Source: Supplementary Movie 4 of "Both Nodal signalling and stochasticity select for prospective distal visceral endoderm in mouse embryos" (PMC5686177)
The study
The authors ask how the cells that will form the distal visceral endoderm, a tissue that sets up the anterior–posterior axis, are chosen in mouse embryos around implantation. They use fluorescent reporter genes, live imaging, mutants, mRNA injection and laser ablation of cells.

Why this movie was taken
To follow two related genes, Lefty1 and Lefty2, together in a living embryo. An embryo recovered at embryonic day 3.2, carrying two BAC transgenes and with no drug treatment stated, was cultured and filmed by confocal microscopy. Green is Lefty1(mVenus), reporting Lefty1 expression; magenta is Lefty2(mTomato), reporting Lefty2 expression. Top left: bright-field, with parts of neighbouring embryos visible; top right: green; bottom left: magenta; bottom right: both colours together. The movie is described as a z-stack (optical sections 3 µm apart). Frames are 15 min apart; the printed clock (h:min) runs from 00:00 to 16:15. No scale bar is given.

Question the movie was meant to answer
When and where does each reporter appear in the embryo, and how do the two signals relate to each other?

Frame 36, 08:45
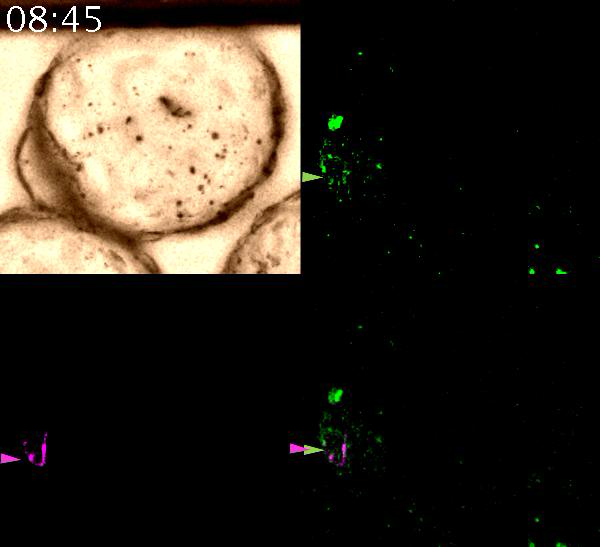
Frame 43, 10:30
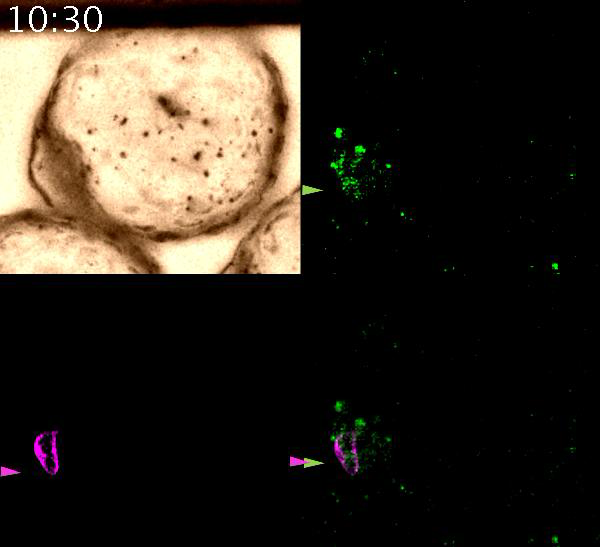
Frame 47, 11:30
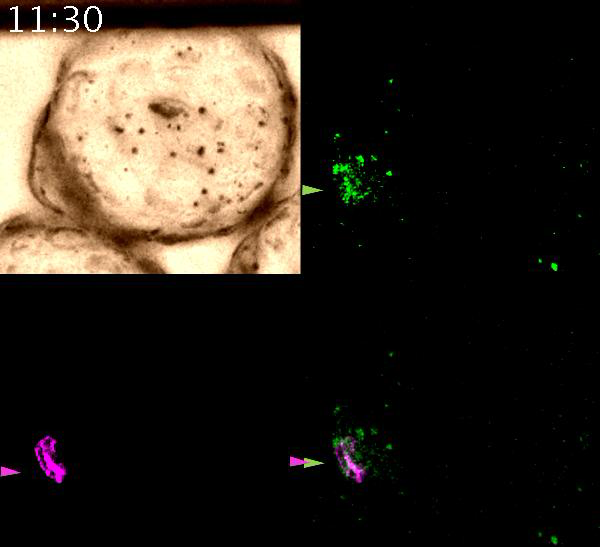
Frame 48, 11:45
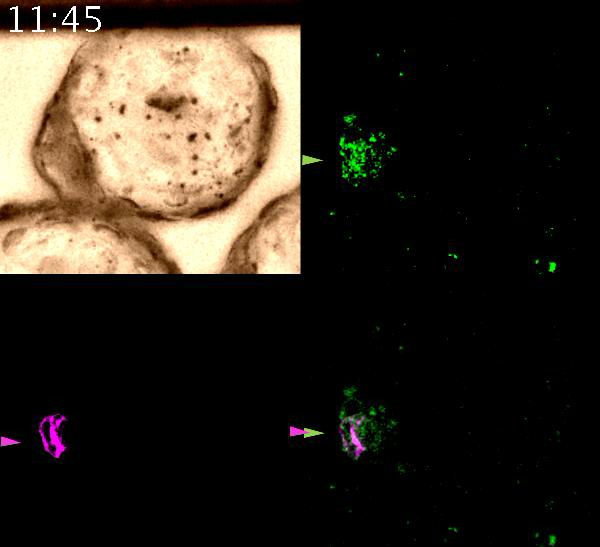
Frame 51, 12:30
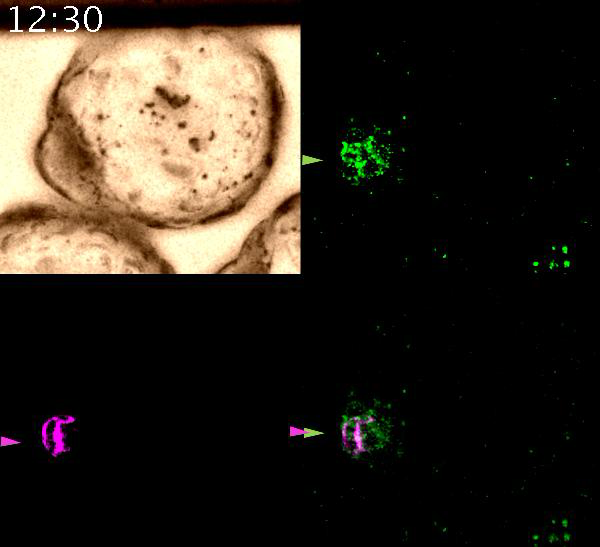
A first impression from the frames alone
Within the traceable cell, a clear Lefty2 outline precedes a clear Lefty1 ring, the reverse of the order across the whole ICM. Seen: Lefty2(mTomato) forms a cell-sized U by 08:45 and a closed outline by 10:30. Lefty1(mVenus) around the same site stays as speckle and forms a recognisable ring on that outline only at 13:15. Much of the evidence for Lefty1 coming first is solid spots elsewhere in the ICM, several of which later shrink like debris. Inference: once signal that does not look like a cell is set aside, this cell may activate Lefty2 as early as Lefty1, or accumulate it faster. The two genes may then be switched on together by Nodal and differ in rate. Faint Lefty1 at the first arrowhead (07:15), reporter brightness, maturation and localization could all produce the same order.

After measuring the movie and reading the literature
Two Lefty reporters appear together in one cell
In the single mouse embryo cell that can be followed, the Lefty1 reporter already lies on the cell's outline when the Lefty2 outline first appears; Lefty2 looks earlier largely because its outline is smoother and clearer.

Lefty1 and Lefty2 restrain Nodal signalling in the early mouse embryo. The first reader saw the Lefty2 reporter outline one inner-cell-mass cell by 08:45-10:30, while Lefty1 looked like a clean ring only at 13:15, and suggested that Lefty2 might start as early as Lefty1 or accumulate faster.

First, what could not be done: no raw stacks, fluorophore swap, single-colour control or transcript counts are available, and only one cell in one embryo can be followed. Gene activation times are therefore untested; only reporter visibility is seen.

The visual contrast is real. Lefty2 shows a few pixels at 07:00, a spot at 07:15 and edge segments at 08:00, then a smooth outline reaching a plateau near 11:15. Lefty1 stays grainy.

The claimed order does not hold. About half of the Lefty2 outline already carries Lefty1 at 08:15-09:00. My first control was too easy because it included empty background, so I restricted it to the speckled inner cell mass and removed compact blobs: the overlap beats practically all shifted positions in 14 of 14 measurable frames from 08:00 to 11:15. Rotating the outline about its own centre also lowers the overlap, at p<0.05 in 19 of 22 frames. Averaged frames show broken Lefty1 walls hours before 13:15. A Lefty1 ring is found at 07:45 and 08:00 in nine of nine settings, with less certain evidence from 07:00.

Some results go the other way. The 07:15 Lefty2 spot has no Lefty1 on it. The 08:00 overlap is weak when blobs are kept. The ring search misses several later frames and gives one isolated early hit. Green rises somewhat with magenta inside the outline, so slight bleed-through is not excluded. Lefty1 reaches half its plateau 15-75 minutes after Lefty2 at six of six thresholds, although a mean-intensity measure reverses this and Lefty2 is clipped. A faster Lefty2 rise is thus possible but unproven.

The caution about early solid spots is plausible but not settled: similar spots occur in an inhibitor-treated embryo with another reporter, whereas the inhibitor panel for this Lefty1 reporter is dark.

The paper already states similar timing, and same-cell expression in six of ten embryos; its figure of this movie skips the onset interval. Unequal Lefty expression from separate enhancers is known in mouse embryonic stem cells.

Verdict: near-simultaneous appearance in one cell, as reported; the reversal is largely visibility.

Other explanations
1. Lefty2 accumulates faster after near-simultaneous onset. For: later Lefty1 half plateau at 6 of 6 thresholds. Against: hull-mean measure reverses; Lefty2 is clipped (15-26% of mask pixels in most frames 46-64), which biases it early; the Lefty1 step at frame 48 coincides with a 16 px displacement; fluorophores differ; one cell. About 20-25%; compatible with the main reading.
2. Lefty2 truly activated first. For: Lefty2 spot at 07:15 without Lefty1 on it. Against: Lefty1 on the outline as soon as the outline exists, ring in frames 32-33. About 7%.
3. Lefty1 slightly first, as the authors' arrowheads imply (green 07:15, magenta 08:00). For: ring scores at 07:15-07:45. Against: a Lefty2 spot at 07:15. About 15%.
4. mTomato bleed-through into the green channel. For: within the mask, green rises with magenta in most sampled frames (e.g. 41, 56, 93 across Lefty2 bins at frame 34). Against: rank correlation only 0.10-0.47, up to 29% of the brightest Lefty2 pixels have almost no green, and the mean ratio varies about twofold (0.32 at frame 40, 0.70 at frame 53). No single-colour control; about 8%.
5. Early solid green spots are debris or autofluorescence. For: compact Venus-channel spots under SB431542 in Movie 2; none in Movie 3; spots outside the ICM in the main movie. Against: the Lefty1(mVenus) SB431542 panel of Supplementary Fig. 2h is dark, without spots, at its endpoint and scaling. About 60%.

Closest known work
PMC5686177 (source; opened): reports similar timing and same-cell expression in 6/10 embryos. Left over: a per-cell overlap measurement and a possible rate difference, neither established beyond one cell.
PMC11676945 (passages read): separate Lefty1 and Lefty2 enhancers and higher Lefty2 than Lefty1 expression in mouse ES cells; no onset order in the ICM.
PMC13740313 (passages read): Lefty1/Lefty2 mutants at gastrulation; no blastocyst onset data in those passages.
Five searches showed no other live study of both genes' onset in blastocysts.

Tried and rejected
First mask-shift control included dark background and overstated significance; replaced by ICM-only, blob-free and rotation controls. Hull-mean Lefty1 rejected for early frames (small hulls, neighbouring blobs). Whole-ICM green counts dominated by solid spots. First back-projection crashed at the field edge and was rerun. Ring-minus-core used only for presence because it misses visible Lefty1. Movie 3 counts include some label pixels.

